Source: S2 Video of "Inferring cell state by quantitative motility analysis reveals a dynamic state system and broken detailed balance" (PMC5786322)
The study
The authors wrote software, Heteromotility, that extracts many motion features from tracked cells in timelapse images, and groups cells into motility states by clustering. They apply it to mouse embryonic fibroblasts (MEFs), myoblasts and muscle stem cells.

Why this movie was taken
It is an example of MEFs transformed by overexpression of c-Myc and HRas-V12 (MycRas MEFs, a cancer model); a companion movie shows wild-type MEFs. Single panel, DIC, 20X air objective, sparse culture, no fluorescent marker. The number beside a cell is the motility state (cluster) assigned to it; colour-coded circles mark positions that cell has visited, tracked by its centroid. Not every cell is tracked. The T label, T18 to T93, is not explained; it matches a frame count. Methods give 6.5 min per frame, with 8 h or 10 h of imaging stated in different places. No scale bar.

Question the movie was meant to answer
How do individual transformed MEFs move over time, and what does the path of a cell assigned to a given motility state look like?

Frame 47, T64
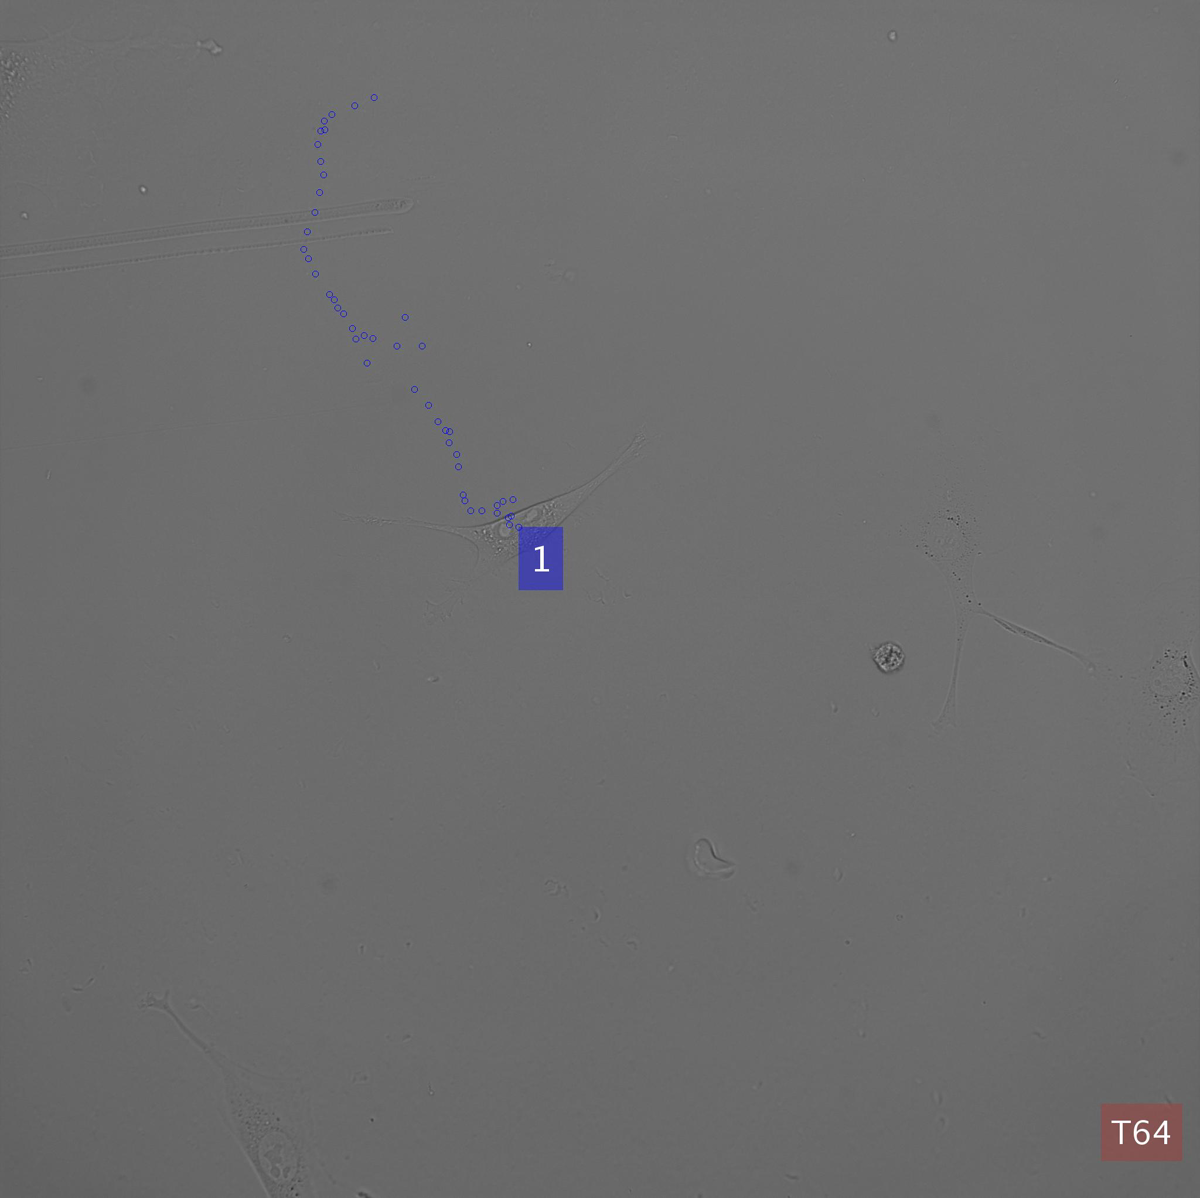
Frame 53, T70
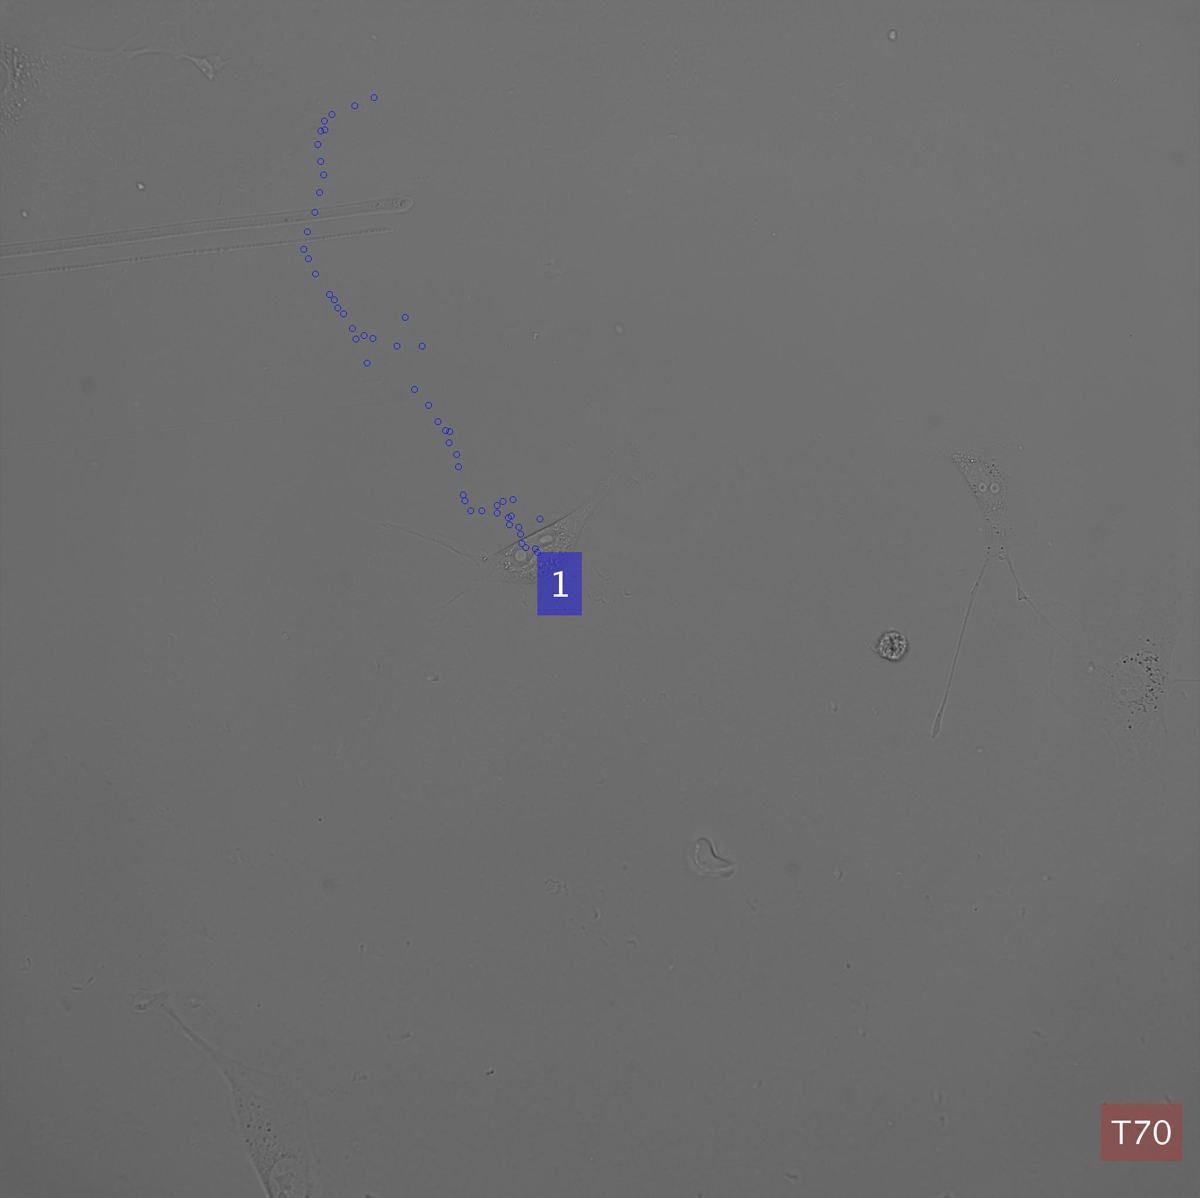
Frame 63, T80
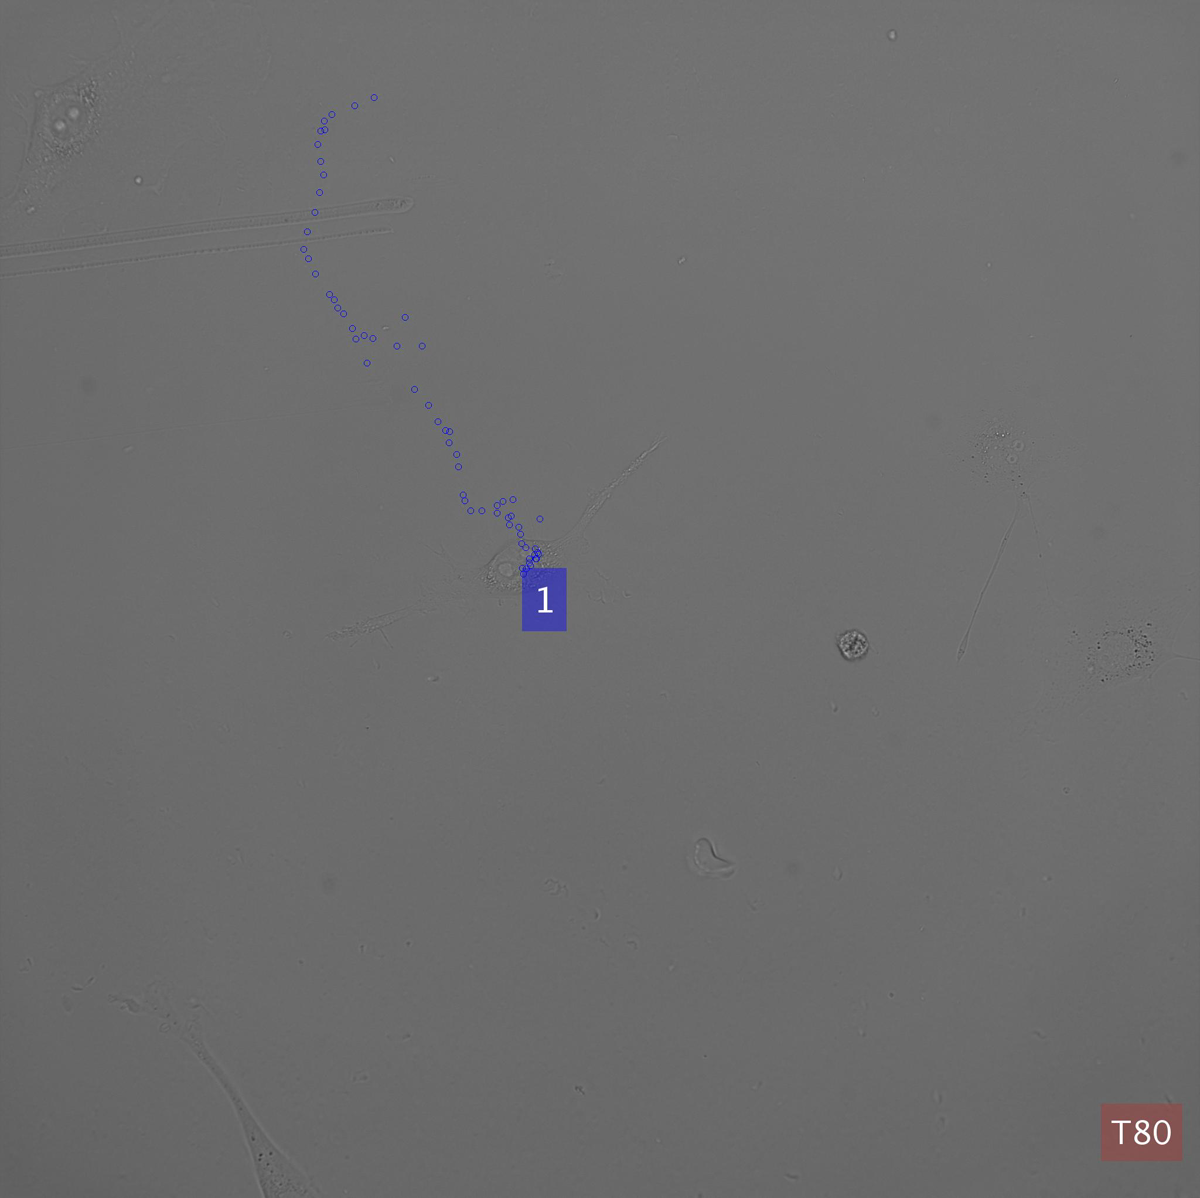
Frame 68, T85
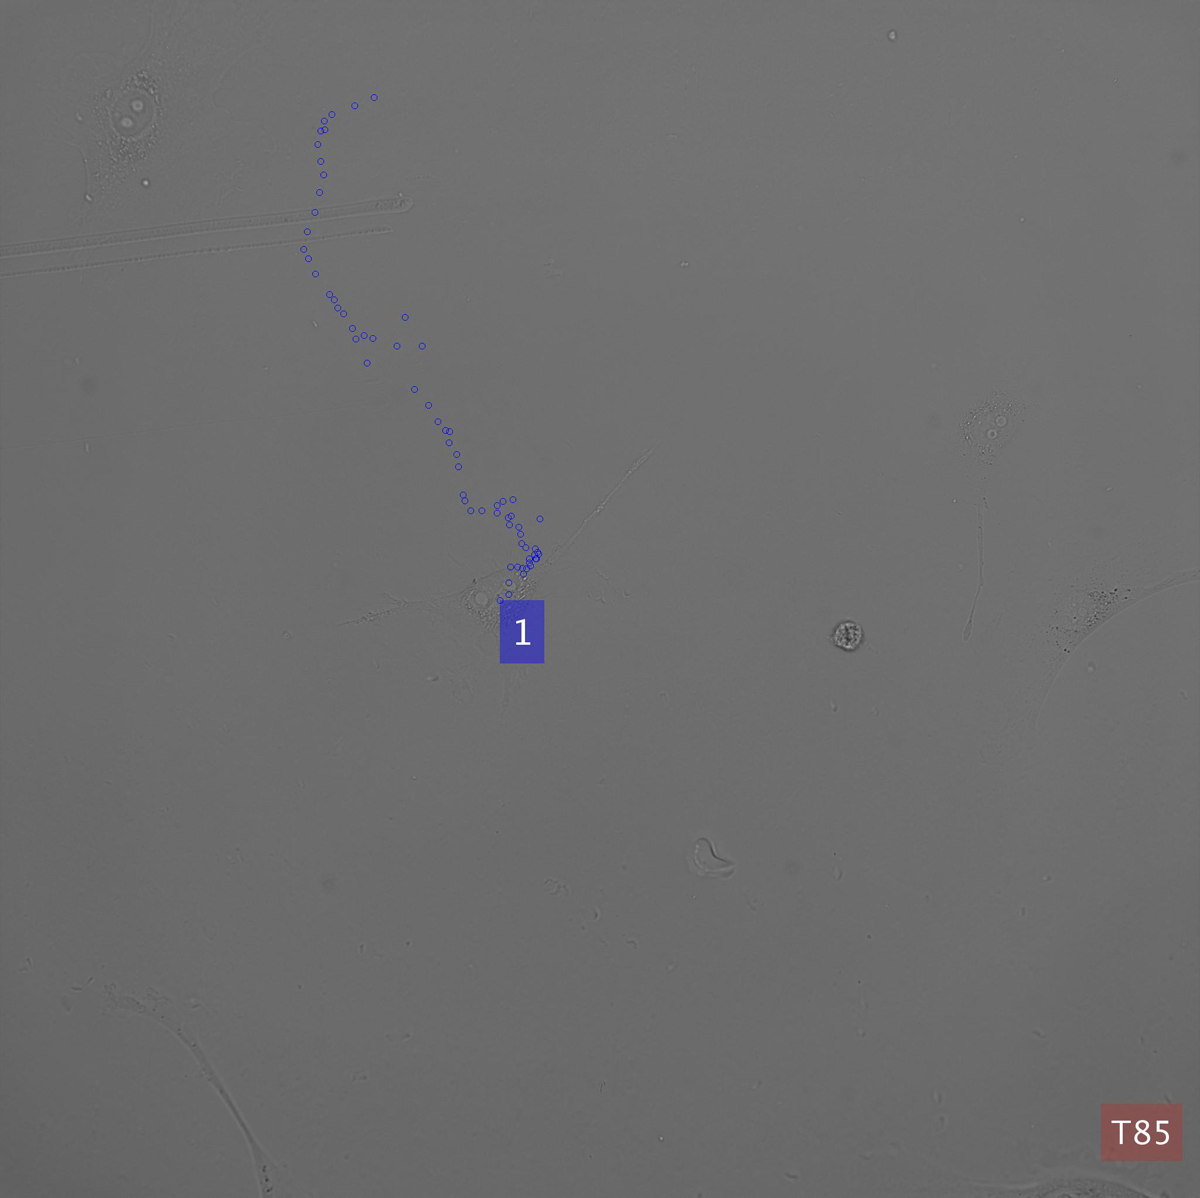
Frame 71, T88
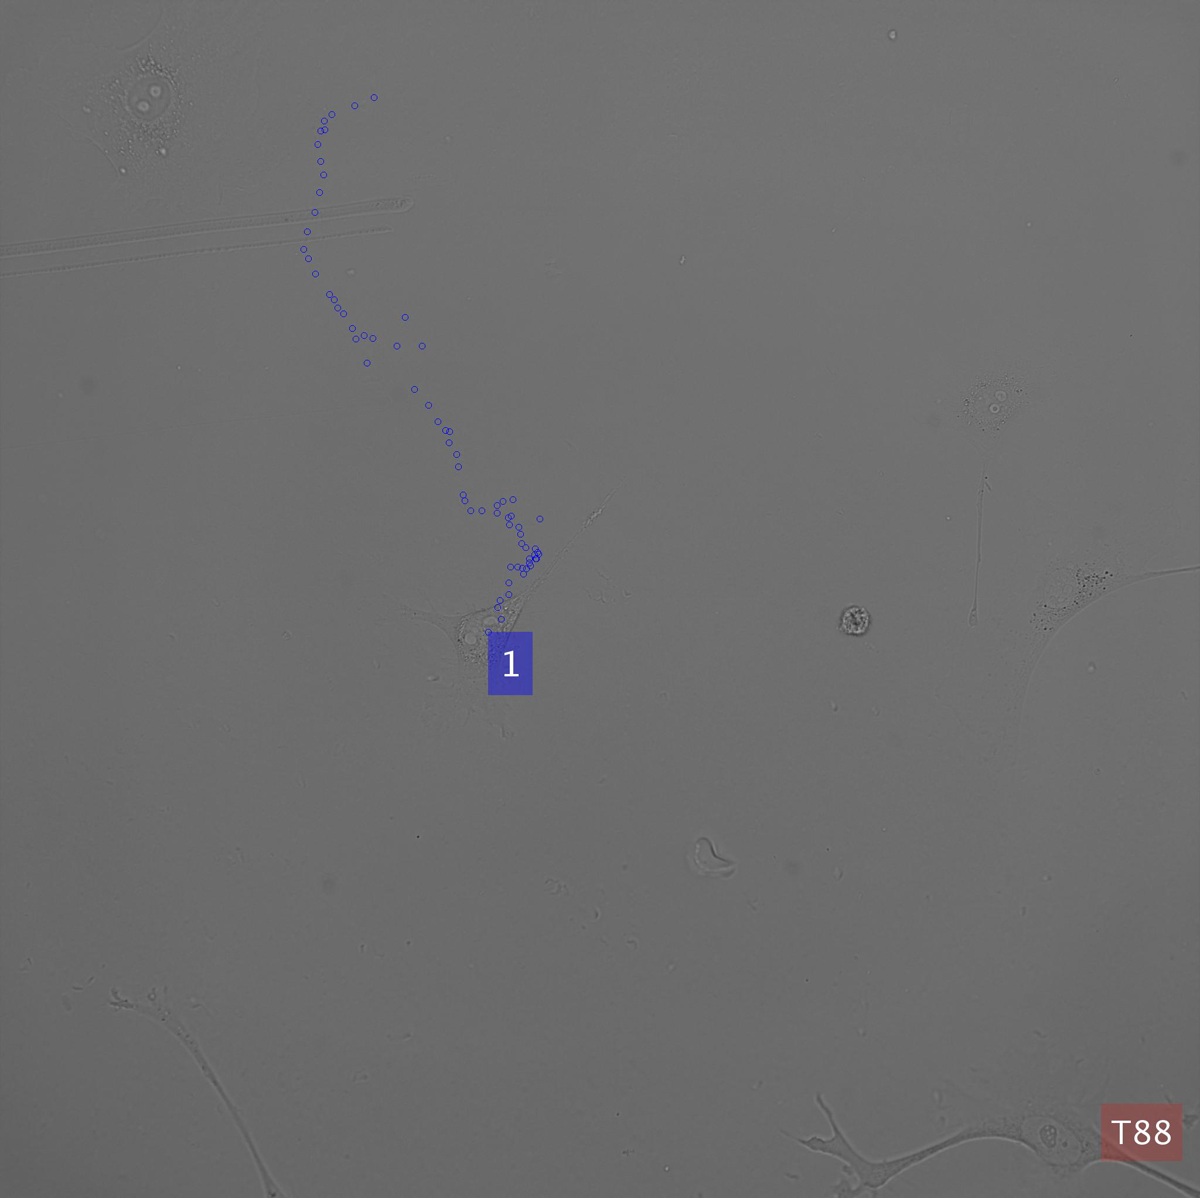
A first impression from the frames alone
A lost arm regrows and its tip stops at nearly the same substrate site. Seen: the arm tip sits at about one place relative to the fixed scratches from T63 to T69. Most of the shaft disappears at T70, leaving a faint strand at T71. By T73 a thick arm with a splayed tip ends close to the former tip position, and it stays near there to about T84. Established: retraction fibres stay stuck to the substrate after a cell margin withdraws and can guide re-spreading. Inference: the site probably keeps adhesions or fibres that work as an address, so one anchor point is used for over two hours (6.5 min per frame) despite the loss of the shaft. The notes report regrowth along a line. The return to the same end point is a stronger claim, because it suggests the fibre's far adhesion sets arm length as well as direction. The arm may instead have thinned below DIC visibility without ever detaching.

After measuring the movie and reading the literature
Fibroblast arm flattens, thickens again at same spot
A crawling mouse fibroblast seemed to lose a long arm and regrow it to the same spot, but contrast-enhanced frames show that most of the arm stayed: in this one event its end became a thin, hard-to-see sheet for about three frames and then thickened again nearby.

First, what could not be tested: there is no membrane or adhesion marker, no cut strand, and only one event (1 arm, 1 cell), so no cause can be shown. At T70 the old tip site itself cannot be told from empty substrate.

The question is whether a transformed fibroblast lost its long arm and regrew it to the same substrate address. Half holds. The thick tip averages (652,429) px at T63-T69 and (662,433) at T73-T80. The 10 px difference is within the 3-19 px steps the tip makes from frame to frame while thick. Debris and scratches move by under 1 px SD and keep their contrast. Late in the dwell the tip stays while the body moves away, so a place, not an arm length, is kept.

Loss of the arm does not hold. The first ~100 px of shaft is still attached at T70 and T71, and the middle of the shaft was already as flat at T69 as at T70. What goes is the bright bulb at the end. In its place are a faint fan, then a fan with a ruffle, then a broad lamella. Compared with the same pixels in 21 frames when the cell was elsewhere, the shaft end and the left of the fan are above all 21 at T70, T71 and T72, and the old-tip site is above all 21 at T71 and T72. Some measurements go the other way: the tip and bulb sites at T70, short stretches of distal shaft at T70-T71, and a comparison with random patches that is only borderline. A one- or two-frame withdrawal of the outermost tens of pixels is therefore possible.

The simplest reading is an arm end that switches between thick and thinly spread. The same arm looks similarly faint at T55-T57 and T60-T61, and one wild-type arm fades twice. Across 4 episodes in these 2 cells, the tip re-thickened within 25 px in 3 and advanced 106 px in 1. Fading thus need not end at the old site, though four hand-picked episodes cannot give a rate. One myoblast also switches between thick and fan-like ends, but moves too much to test return.

The paper counts extensions and retractions only as part of centroid motion, and none of its ten figures with MEF data shows arms or adhesions. The nearest paper opened, PMC4167701, already describes fibroblast lamellipodia cycling over and pausing at adhesions, on a smaller scale. Nothing new is established here. Verdict: a real but ordinary shape change, read as loss and regrowth because a thin lamella is almost invisible in unenhanced DIC.

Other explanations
1) Brief withdrawal of the outermost tens of px at T70, then lamellar re-protrusion over ground just left, no special anchor: about 0.2. For: old-tip and blob sites at background at T70. Against: fan beside them in the same frame, tip site occupied one frame later.
2) The reader's account (arm lost; residual far adhesion acts as an address that sets arm length): about 0.04. For: endpoints 10 px apart; 3 of 4 fading episodes in 2 cells ended within 25 px. Against: whole arm not lost; 1 of 4 episodes advanced 106 px; 10 px is within ordinary tip jitter; the tip stays while the body moves away late in the dwell, so a place, not a length, is kept.
3) Imaging artefact (defocus, drift, repeated frame): <0.02.

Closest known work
Nearest opened: PMC4167701. Same: fibroblast lamellipodia repeatedly protrude and retract over integrin adhesions and pause at their distal end. Differs: ~1.3 µm, ~0.5 min cycles in spreading cells with an integrin marker; here tens of px over ~20 min, no marker. Left as new: nothing established; only one unmarked event on a longer scale.
PMC8257581 (opened). Same: preference for ground already visited. Differs: whole MDCK cells on micropatterns, not one arm tip.
PMC7407199 and PMC4766498 (abstracts only): lamellipodia in MEFs and induced protrusion-retraction in fibroblasts; no site return in the abstracts.

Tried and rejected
Tests the address claim needs but that could not be run: membrane label, adhesion imaging, cutting of the strand, randomised regrowth control. A return null was approximated only by 4 fading episodes in 2 cells, too few for statistics and chosen by eye. The first segmentation had contaminated background patches; the median + 4 MAD version still breaks the thin arm at T82 and misses faint fans (e.g. T60). Drift, defocus and repeats were tested and rejected. The wild-type trace was first cut by its mask at y=335 and was redone with a larger mask.

